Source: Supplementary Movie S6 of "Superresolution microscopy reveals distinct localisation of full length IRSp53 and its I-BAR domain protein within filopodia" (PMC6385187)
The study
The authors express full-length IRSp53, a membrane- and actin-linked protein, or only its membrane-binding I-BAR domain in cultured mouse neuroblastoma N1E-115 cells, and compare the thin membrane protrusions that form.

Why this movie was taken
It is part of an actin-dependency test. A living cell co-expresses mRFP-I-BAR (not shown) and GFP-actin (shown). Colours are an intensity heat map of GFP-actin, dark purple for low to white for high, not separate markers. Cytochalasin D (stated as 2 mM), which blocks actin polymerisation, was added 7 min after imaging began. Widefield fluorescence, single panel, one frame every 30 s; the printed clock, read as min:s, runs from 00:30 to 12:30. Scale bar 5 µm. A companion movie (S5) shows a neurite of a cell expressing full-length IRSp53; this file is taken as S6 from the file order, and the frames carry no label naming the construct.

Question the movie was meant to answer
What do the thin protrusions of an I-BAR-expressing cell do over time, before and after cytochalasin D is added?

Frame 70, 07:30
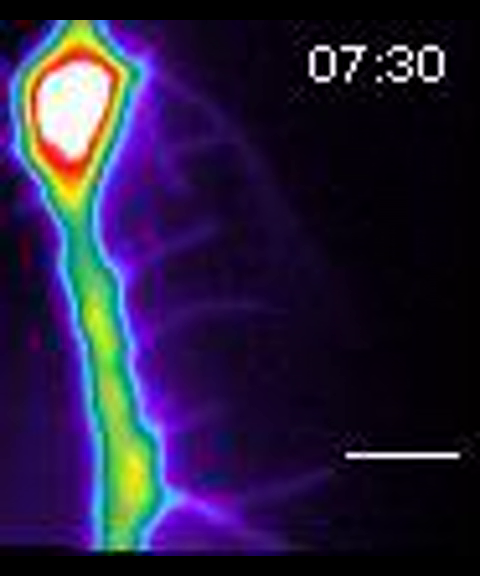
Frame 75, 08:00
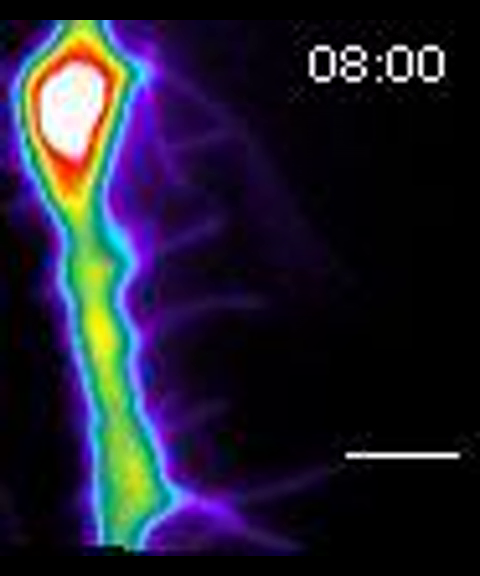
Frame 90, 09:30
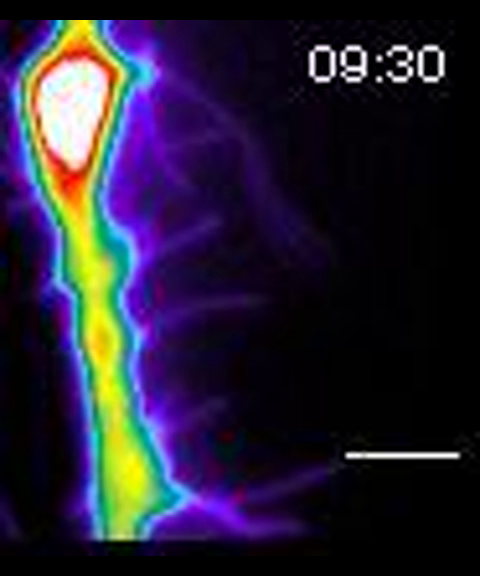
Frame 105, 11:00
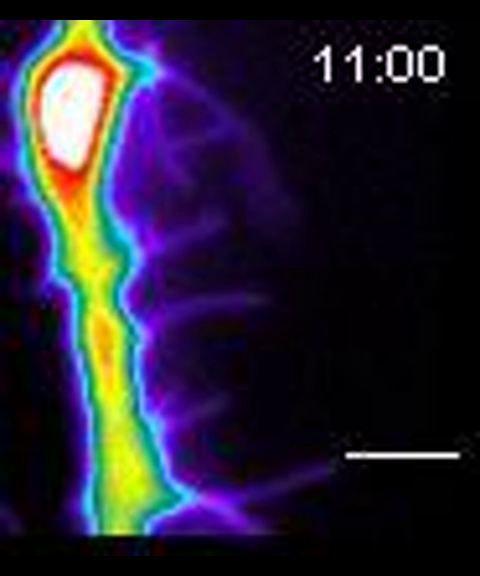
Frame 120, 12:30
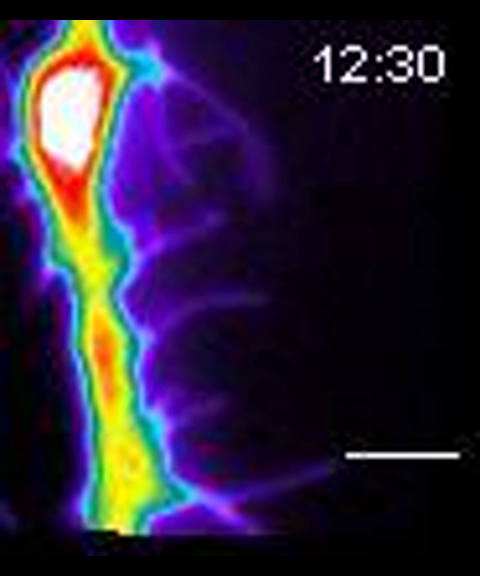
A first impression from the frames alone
Shaft edge becomes a scalloped outline with points at protrusion roots after cytochalasin D. Seen: before the drug the flank is nearly smooth or weakly beaded. From 08:00, and clearly by 11:00-12:30, it forms concave arcs joining outward points. Each point sits at a protrusion root: the formerly hooked one, the straight one, the small one above the fork, and the fork. The swelling's corner does the same for the long arching protrusion. The waist between points barely retreats. Known: in adherent cells with a weakened actin network, the edge between fixed points takes up inward arcs set by tension. Inference: I-BAR protrusions may act as mechanical tethers holding the shaft membrane once the cortex softens, a load-bearing role separate from how they are made. Cytoplasm filling the roots is an alternative.

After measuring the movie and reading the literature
Protrusion bases bulge outward after an actin-blocking drug
In the single cell filmed, the process became scalloped after the actin-blocking drug because its edge bulged outward near the bases of four thin protrusions, while the edge between them did not pull inward.

The tests that would establish tethering cannot be run on this file: no protrusion is cut, no tension is measured, and there is no vehicle or I-BAR-negative cell. What can be tested goes against it. This is one cell and four roots.

Before cytochalasin D the flank is gently beaded; afterwards it bears outward points near its protrusion bases. By 12:30 the edge at the four roots had moved out 12-22 px (0.6-1.0 µm), while three shaft arcs moved -0.6 to +4 px. A displacement profile made without preset windows gives four outward peaks and a minimum of -0.5 px. Points grew out; shaft arcs did not sink in. Actin signal just outside the old edge rises at the roots and stays flat at those arcs. Outward bulging of actin-containing material fits best.

Several measurements limit this. Pre-drug edge drift over minutes reaches 8-9 px, so only the hooked root is far above it. Peaks lie 9-15 px from independently located roots, nearer than random points (37 px), but a test preserving their spacing is not significant (p 0.12-0.28). The small root is largely older and the fork was already a point; hooked and straight are the two convincing gains, though dimly visible beforehand at the lowest contour. The waist bulges too, on both sides, so bulging is not confined to roots. The hooked root jumps within one 30 s interval, as background haze vanishes, suggesting a focus, medium or display change; the other three continue afterwards.

The swelling is the one place resembling a tether: its flank retreats 17 px while its corner extends 19 px.

In S5, a full-length IRSp53 neurite, all three tested roots are points before and after the drug, so such points are not unique to I-BAR cells. Their growth is seen at one of three contour levels only, in a saturated display. The growth is therefore not replicated, and its I-BAR specificity is untested.

The source reports only that I-BAR protrusions were unaffected. Fig 5B pictures the points from 09:00 without comment, and Fig 5A shows a triangular root before the drug. The supplementary text adds nothing. Nearest opened paper: fly axons widen and gain dense content in cytochalasin D (PMC5660205). What remains is uneven bulging near protrusion necks in one cell.

Cause is inference. Imaging a membrane or volume marker with actin, in vehicle and I-BAR-negative cells, would decide.

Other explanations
1. Mechanical tethering by I-BAR protrusions (first reader). 10% as main cause. The needed tests (cutting a protrusion, tension, adhesion imaging, I-BAR-negative cell) cannot be run here. For: points lie near roots; the swelling flank retreats 17 px while its corner goes out 19 px; protrusions and swelling shift about 18 px relative to each other in the registered movie (-10 and +8). Against: 0 of 3 shaft arcs retreat by 12:30; points are not confined to I-BAR cells, since 3 of 3 roots tested in S5 are points before the drug. Whether their growth is I-BAR-specific is untested.

2. Focus, medium or display step at drug addition. 20% as main cause, and probably a contributor to the hooked root. For: haze vanishes on both sides in the interval in which the hooked root jumps. Against: straight, small and fork roots grow after 8:30; swelling-flank retreat starts at 7:30; subtracting a uniform background cannot move contours out.

3. Brightening that reveals older faint flares. 5% as main cause. For: the small root and, at level 3, hooked and straight are visible before the drug. Against: matched at the same or much dimmer pre-drug levels (4-5), hooked is 5-8 and straight 5-12 px, versus 34-36 and 21-22 px after.

4. Actin clumps at roots rather than cytoplasm. 10%; not separable without a volume or membrane marker.

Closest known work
PMC5660205 (opened, passages): nearest. Drosophila axons given cytochalasin D widen and gain denser content, read as loss of circumferential actin tension. Same: drug class effect, widening, inflow. Left as new here: unequal outward bulging near protrusion roots, in one cell.

PMC2682576 (opened, passages): latrunculin B arborizes I-BAR and control melanoma cells alike; a higher dose retracts all protrusions. Differs: fixed cells at 30 min, no root measurement.

PMC6385187 (source, opened in passages, Fig 5 viewed): the same event pictured, shape not discussed.

PMC8391736 (abstract only, not opened): invaginated actin arcs on structured substrates even without myosin IIA contractility. Differs: no cytochalasin or protrusion tethers in the abstract.

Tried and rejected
- Contour peak counts alone: peaks wander before the drug; at level 9.5 roughness does not rise (4.1-4.8 before, 3.3-4.8 after).
- Claim that hooked and straight points are new at every level: withdrawn, they are dimly visible at level 3 before the drug.
- Claim that S5 root points grow: withdrawn; a first trace followed the filopodia themselves, and with filopodia removed only 1 of 3 levels rises.
- Frame SD of 0.4 px as noise: replaced by the pre-drug control, about 8 px.
- Left-flank bump near row 280 as a gain: withdrawn.
- Pure brightening: rejected for hooked and straight roots, not for the small one.
- Ten literature searches returned no report of root bulging after cytochalasin; weak evidence, titles and abstracts only.

